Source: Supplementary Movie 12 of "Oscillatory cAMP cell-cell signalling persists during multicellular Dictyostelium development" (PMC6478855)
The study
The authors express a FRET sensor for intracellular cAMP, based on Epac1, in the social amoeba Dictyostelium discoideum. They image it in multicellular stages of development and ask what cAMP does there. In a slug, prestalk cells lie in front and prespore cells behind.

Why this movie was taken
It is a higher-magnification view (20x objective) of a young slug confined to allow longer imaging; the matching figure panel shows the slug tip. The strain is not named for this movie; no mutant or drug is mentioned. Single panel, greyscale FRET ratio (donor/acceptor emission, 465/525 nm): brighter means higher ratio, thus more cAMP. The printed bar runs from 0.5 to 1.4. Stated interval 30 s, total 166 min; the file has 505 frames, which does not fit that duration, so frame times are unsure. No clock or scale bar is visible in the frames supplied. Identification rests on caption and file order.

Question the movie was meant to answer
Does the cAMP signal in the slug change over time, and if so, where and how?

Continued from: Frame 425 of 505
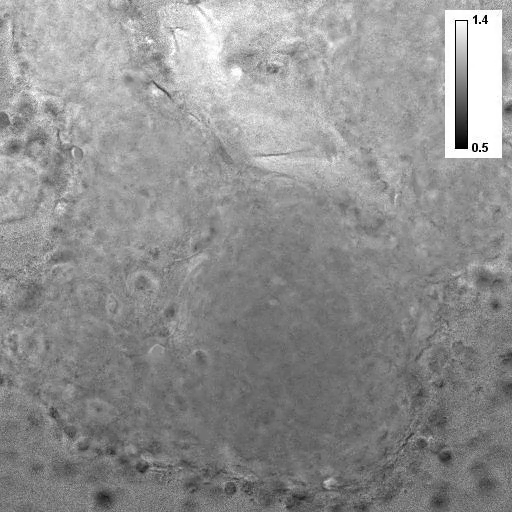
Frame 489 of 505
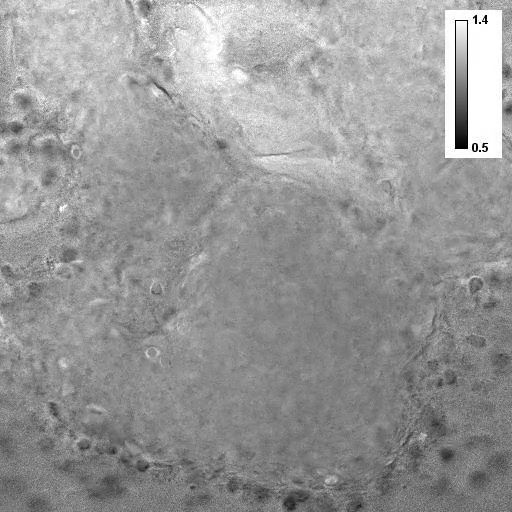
The central mass finishes its third cAMP recovery and probably begins a fourth pulse, while the lobe fires twice more. Over roughly 21–32 minutes, the central cells sink further, creep upward for most of the remaining interval, then rise much faster in the last 3–5 minutes. The flank below the lobe appears to lead the upper interior, though no recovery is visible yet. If this is a pulse, it starts about 34–51 minutes after the third, only slightly sooner than the last gap, so the central interval is no longer shortening much.

Early on, the lobe completes an eighth, weaker pulse from tip to base, 5–8 minutes after the seventh. It falls, fires a ninth from its outer side about 10–15 minutes later, and then drops below the centre near its base. This opposite change argues against uniform brightening, and again the two masses are out of step. The unequal gaps show that the lobe's faster rhythm is irregular, with close pairs between longer rests. Cells beyond the crease also fall and rise again, shortly after the lobe, perhaps through a shared or unseen trigger. Repeated episodes fit relay with adaptation and cAMP clearance, with each mass responding at its own interval.

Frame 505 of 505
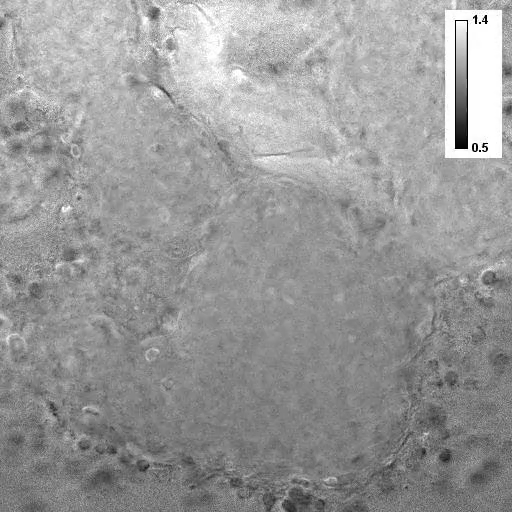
The central mass fires its fourth cAMP pulse and recovers part of the way within about 5–8 minutes, confirming what the last note called probable. The raised zone crosses from the flank below the lobe, through the interior, to the opposite margin. The starting flank dims while the far side is still high, and finally the whole mass falls, though it ends well above its resting level, with a few small cells or clusters standing out. This order again fits relay followed by receptor adaptation and phosphodiesterase clearance. The pulse enters from a different side than the first three, so the centre's entry point also shifts.

The lobe also rises again from its outer side, by count a tenth time. Its base stays low beside the rising centre, fills in last, then the lobe declines. The two masses now fire almost together yet by separate routes, so this may be coincidence or a shared unseen trigger rather than coupling.

Tissue flanking the centre's far side ends higher as the centre recovers, probably through outward spread. Slug cells here thus keep relaying cAMP in recurrent waves with shifting routes; the movie cannot assign these to prestalk or prespore cells.

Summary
The slug cells probably relay cAMP: cAMP binding cAR1 would activate ACA, and the cells then secrete more cAMP. Receptor adaptation and phosphodiesterase would end each pulse. The sensor shows only the resulting cytosolic rise and fall. Times are ranges, because all 505 frames differ: that makes 20 s per frame if the stated 166 minutes holds, or 30 s if the stated interval does.

For roughly the first 42–63 min the tissue drew together while its main masses stayed quiet; only two small groups near the crease fired brief local pulses. A front then entered the central mass from its free margin, crossed it in about 5–7 min, raising the ratio by up to 0.2, and ran on through the lobe across the cleft to the tissue past its tip. The central mass peaked four times, at about 47–71, 95–142, 131–197 and 165–248 min, so its intervals shortened from 47–71 to 37–55 and then 34–51 min. The lobe fired at least ten times, irregularly, 4–26 min apart after its second pulse, and after the first wave always from its tip side. Cells stayed largely in place as fronts passed, so the signal travelled, not the cells. By the end the central mass was rounder and falling from its fourth pulse.

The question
Yes: the cAMP signal changes over time, as recurrent waves that rise, travel and recover. The movie answers this clearly. Frames 130–167 show the first complete wave, 274–311 the second in the central mass, 383–438 the third, and 480–505 the fourth, not fully recovered. Neighbouring masses change in opposite directions (147, 397), which argues against illumination or focus drift; two sudden refocusings (121–122, 234–235) do not coincide with a wave.

Where and how is answered only partly. The centre's first three waves entered at its lower free margin and its fourth from the flank below the lobe; the lobe's came mostly from its tip side. Initiating cells are not identified, and some sources may lie out of view. The slug axis and prestalk–prespore boundary cannot be made out, so no cell type can be assigned. Nothing here tests the roles of cAR1, ACA or phosphodiesterase. Ratios are uncalibrated, and confinement may alter the rhythm: with another cAMP sensor, waves were clear in mounds but faded to a steady level in migrating slugs (PMC6345914).

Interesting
1. Adjoining masses keep different rhythms. The first wave swept through centre and lobe alike, but later the lobe often fired while the centre rested, and fronts stopped at their border (397, 425). Weakening coupling, different excitability or separate sources could explain this. I am confident of the mismatch, not its cause. Uncage cAMP on one side and watch whether the other responds; add cell-type markers.

2. The lobe often fires in close pairs (264 and 275, 377 and 391, 415 and 431), 4–8 min apart, near the 4.7–5.6 min reported for tight mounds and early aggregation (PMC6345914), with longer rests between. The mass beyond the crease usually joins in. I am confident of the pairs, less so of a shared trigger. Image the whole slug unconfined and at different confinement pressures, with a cAMP-insensitive sensor as control.

3. Entry sites shift: the lobe's later waves ran opposite to its first (151, 283), and the mass beyond the crease reversed its order too (333, 373). This suggests no single fixed pacemaker, with moderate confidence because sources may be hidden. Perturb ACA or the phosphodiesterase locally, and map each origin.

